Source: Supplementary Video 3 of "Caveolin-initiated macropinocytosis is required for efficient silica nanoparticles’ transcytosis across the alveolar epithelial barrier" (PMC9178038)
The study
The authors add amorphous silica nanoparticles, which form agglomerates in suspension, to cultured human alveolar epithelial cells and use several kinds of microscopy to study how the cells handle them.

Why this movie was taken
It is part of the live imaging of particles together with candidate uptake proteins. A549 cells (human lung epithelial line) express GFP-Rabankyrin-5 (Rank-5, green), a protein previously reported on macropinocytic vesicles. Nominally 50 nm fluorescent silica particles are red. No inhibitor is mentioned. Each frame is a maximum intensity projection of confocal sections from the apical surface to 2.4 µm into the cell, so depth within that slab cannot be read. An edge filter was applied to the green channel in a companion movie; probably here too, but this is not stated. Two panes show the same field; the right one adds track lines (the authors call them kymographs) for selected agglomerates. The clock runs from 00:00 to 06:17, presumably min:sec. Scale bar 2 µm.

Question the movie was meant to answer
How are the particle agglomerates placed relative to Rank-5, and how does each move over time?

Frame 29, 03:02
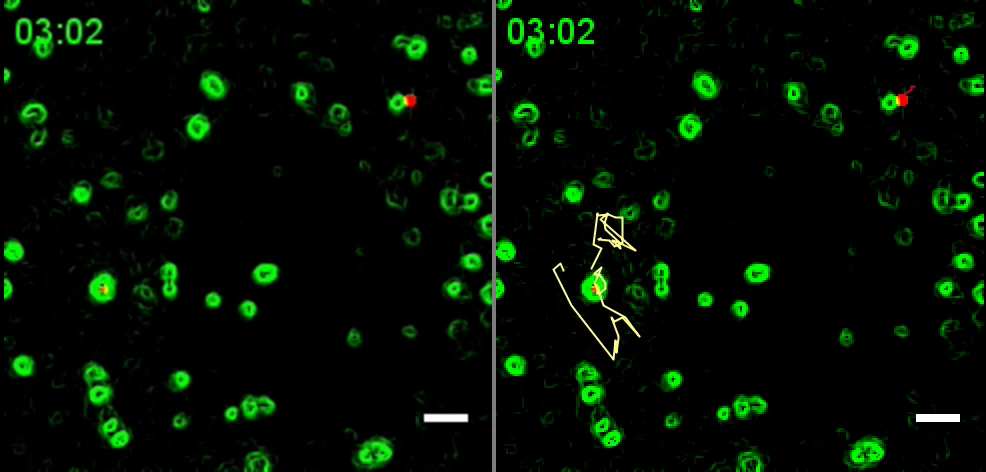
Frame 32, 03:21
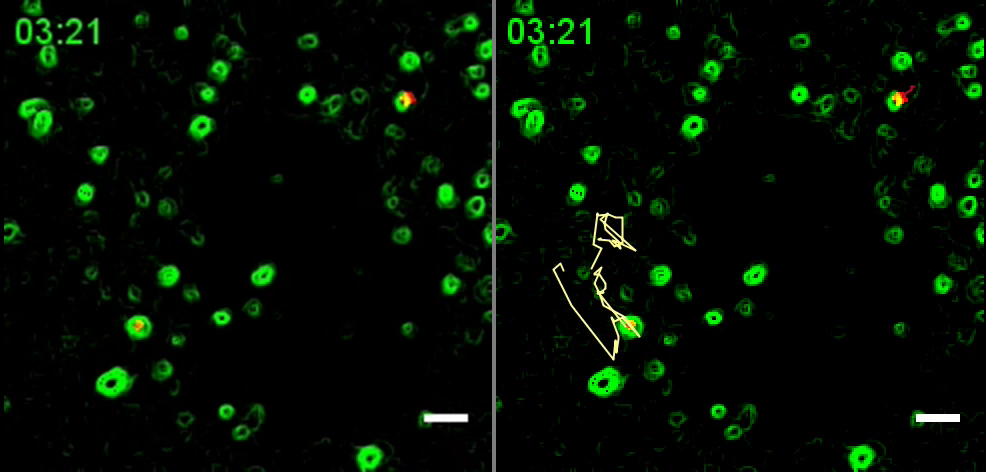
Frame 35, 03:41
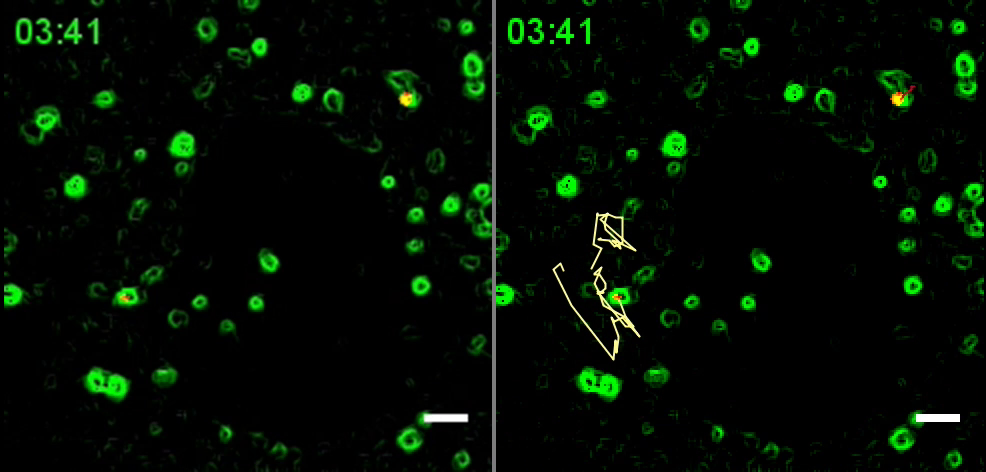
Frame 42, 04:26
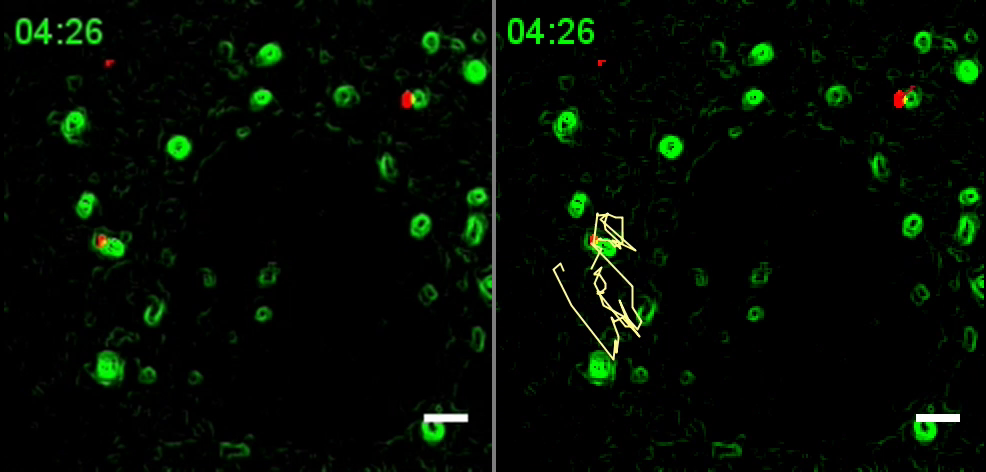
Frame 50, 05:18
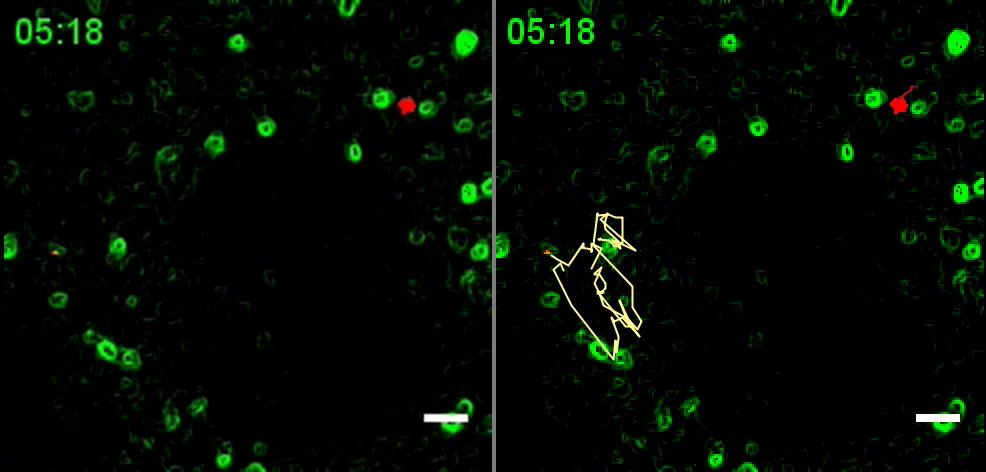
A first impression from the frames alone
As bright Rank-5 rings decline, weak angular outlines and a faint rim around the presumed nuclear region become more visible. Frames: bright round rings become sparse. From about 03:41, weak irregular outlines fill more of the surrounding cytoplasm, and a thin broken arc traces the edge of the emptied centre (clearest at 03:41 and 05:51). The notes explain the ring loss by a slab shift and do not discuss the arc or the outlines. Inference: an edge filter would outline any step in diffuse GFP, including the border of the nucleus. Rank-5 leaving membranes for the cytosol, for example after PI3P loss, could therefore produce both changes. Rivals are the nucleus rising into the slab and pushing vesicles aside, a focus shift, or bleaching followed by contrast rescaling. Growth of the apical agglomerate's signal argues against a simple shift deeper into the cell.

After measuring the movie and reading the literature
Changing imaging depth probably mimics vesicle protein loss
In the one cell filmed, bright rings disappear and faint outlines emerge probably because the imaged slab slid about a micrometre toward the top of the cell, and not because the protein left its membranes, though only unprocessed image stacks could prove it.

The decisive test cannot be run: no unfiltered or full-depth late stack is available. What follows concerns one cell.

Over six minutes its bright Rank-5 vesicles become sparse while faint angular outlines and a thin border around a dark centre emerge. These changes are real in the pixels. Bright objects fall from 46 to 17, faint objects per area double, and border segments appear in late frames. The border is not special: it brightens with the surrounding outlines, with no trend in their ratio.

The proposed reading was that Rank-5 leaves membranes for the cytosol. Supplementary Video 2 argues against it. It is a z-stack of the same cell at about the time of frame 1, registering at exactly twofold scale (0.78 with section 6; shifted control about -0.05). Its apical sections already show the late appearance: an oval without rings, a broken rim and faint outlines. Deeper sections hold the abundant rings, including those across the centre.

Matched to this stack, the view climbs from sections 6-8 to sections 1-3 (rho -0.91). The late match is weak, 0.40-0.45, and random ring loss alone reaches the late depth in 7 of 200 trials. Removing all central rings and half the others never does, 0 of 200. The red particles give a check that does not depend on GFP. The surface agglomerate, found only in the top section, grows from 48 to about 150-220 pixels, while inner particles, found in sections 4-7, decline and nearly vanish in frames 49-57. Opposite changes are what a shift toward the surface predicts. The first reader used agglomerate growth against a shift deeper, which it does oppose, but did not consider a shallower one.

Several measurements do not fit neatly. Faint outlines are denser in deep than apical sections, so depth alone does not explain their rise. At the start they are plentiful in the sections yet nearly absent at the same pixels of the projection (0.18-0.33 in sections 4-7 versus 0.02), so projection, filter or scaling governs their visibility. Early ring densities differ between the two movies, and late frames keep outlines where sections 1-3 are nearly empty, so the late slab still reaches about section 4. The late hole is somewhat smaller and displaced.

The change in depth is thus well supported but inferred; its cause, stage drift or the cell sinking, is untested. The paper does not mention it, and its figure uses the first two minutes only. The original Rank-5 study found that the protein, unlike EEA1, did not readily dissociate when PI3-kinase was inhibited, weakening the lipid-loss idea. The lesson is narrow: ring counts late in Video 3 should not be read as Rank-5 loss, and the enlarging agglomerate need not be particle growth.

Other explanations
1. Rank-5 release to cytosol, e.g. PI3P loss (about 5%). For: rings fall while outlines rise; raw cytosolic GFP is unavailable, so it is not directly tested. Against: complete loss centrally but about half elsewhere; survivors bright; outlines and rim pre-exist in Video 2; two opposite red-channel changes unexplained; PMC514490 reports that Rank-5, unlike EEA1, did not readily dissociate upon PI3-kinase inhibition.
2. Bleaching with rescaling as main cause (about 7%; likely contributor to outline visibility). For: faint structures rise as bright ones fall; display clipped; scaling differs between movies. Against: dimming frames 1-6 to 15% leaves the match unchanged; loss is spatially selective; apical red grows.
3. Nucleus rising or vesicles displaced within a fixed slab (about 5%). For: the hole empties completely. Against: outside rings also fall; hole exists in apical sections at the start; apical red growth unexplained unless the cell surface also moves.
4. Slab moving deeper (<1%): contradicted by the agglomerate and depth match. The first reader rejected a deeper shift but did not consider a shallower one.

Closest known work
Nearest: PMC5943362 (opened at passages), which states that thermal drift and cell motion in 3D mean no single focal plane suits a time-lapse. Same kind of artefact; differs in organism (yeast), bright field and duration. Left as new: only the demonstration that it probably affects this movie.
PMC9178038 (opened): source; Video 2 supplies the depth reference; change not described.
PMC514490 (opened at passages): Rank-5 on macropinosomes and early endosomes; not readily released on PI3-kinase inhibition. Differs: fibroblasts and drug.
PMC8946653 (opened at passages): Vps34 inhibitor disperses PI3P-binding modules by 10 min. Resembles the proposed mechanism; drug-induced, and no Rank-5 test in passages read.
PMC11018839 (search abstract only): ANKFY1 on endosomes.

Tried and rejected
Uniform gain rise: hole-core noise shows no trend (0.55 to 0.47), but the floor is clipped at zero, so rescaling is not excluded. Non-negative fitting of single frames to sections: uninformative after frame 1 because rings move. Fine-scale matching decays within about 30 s, so smoothed matching was used. Selective rim increase: not found. Random 60% ring loss: first run (50 trials) gave 3.5-6.4; larger run (200) reached 2.15, with 7 of 200 in the late range. The depth match is therefore not decisive alone. Harder control with all central rings and half the rest removed: 0 of 200. The earlier statement that the enlarging agglomerate 'is not particle growth' is narrowed to 'need not be'.

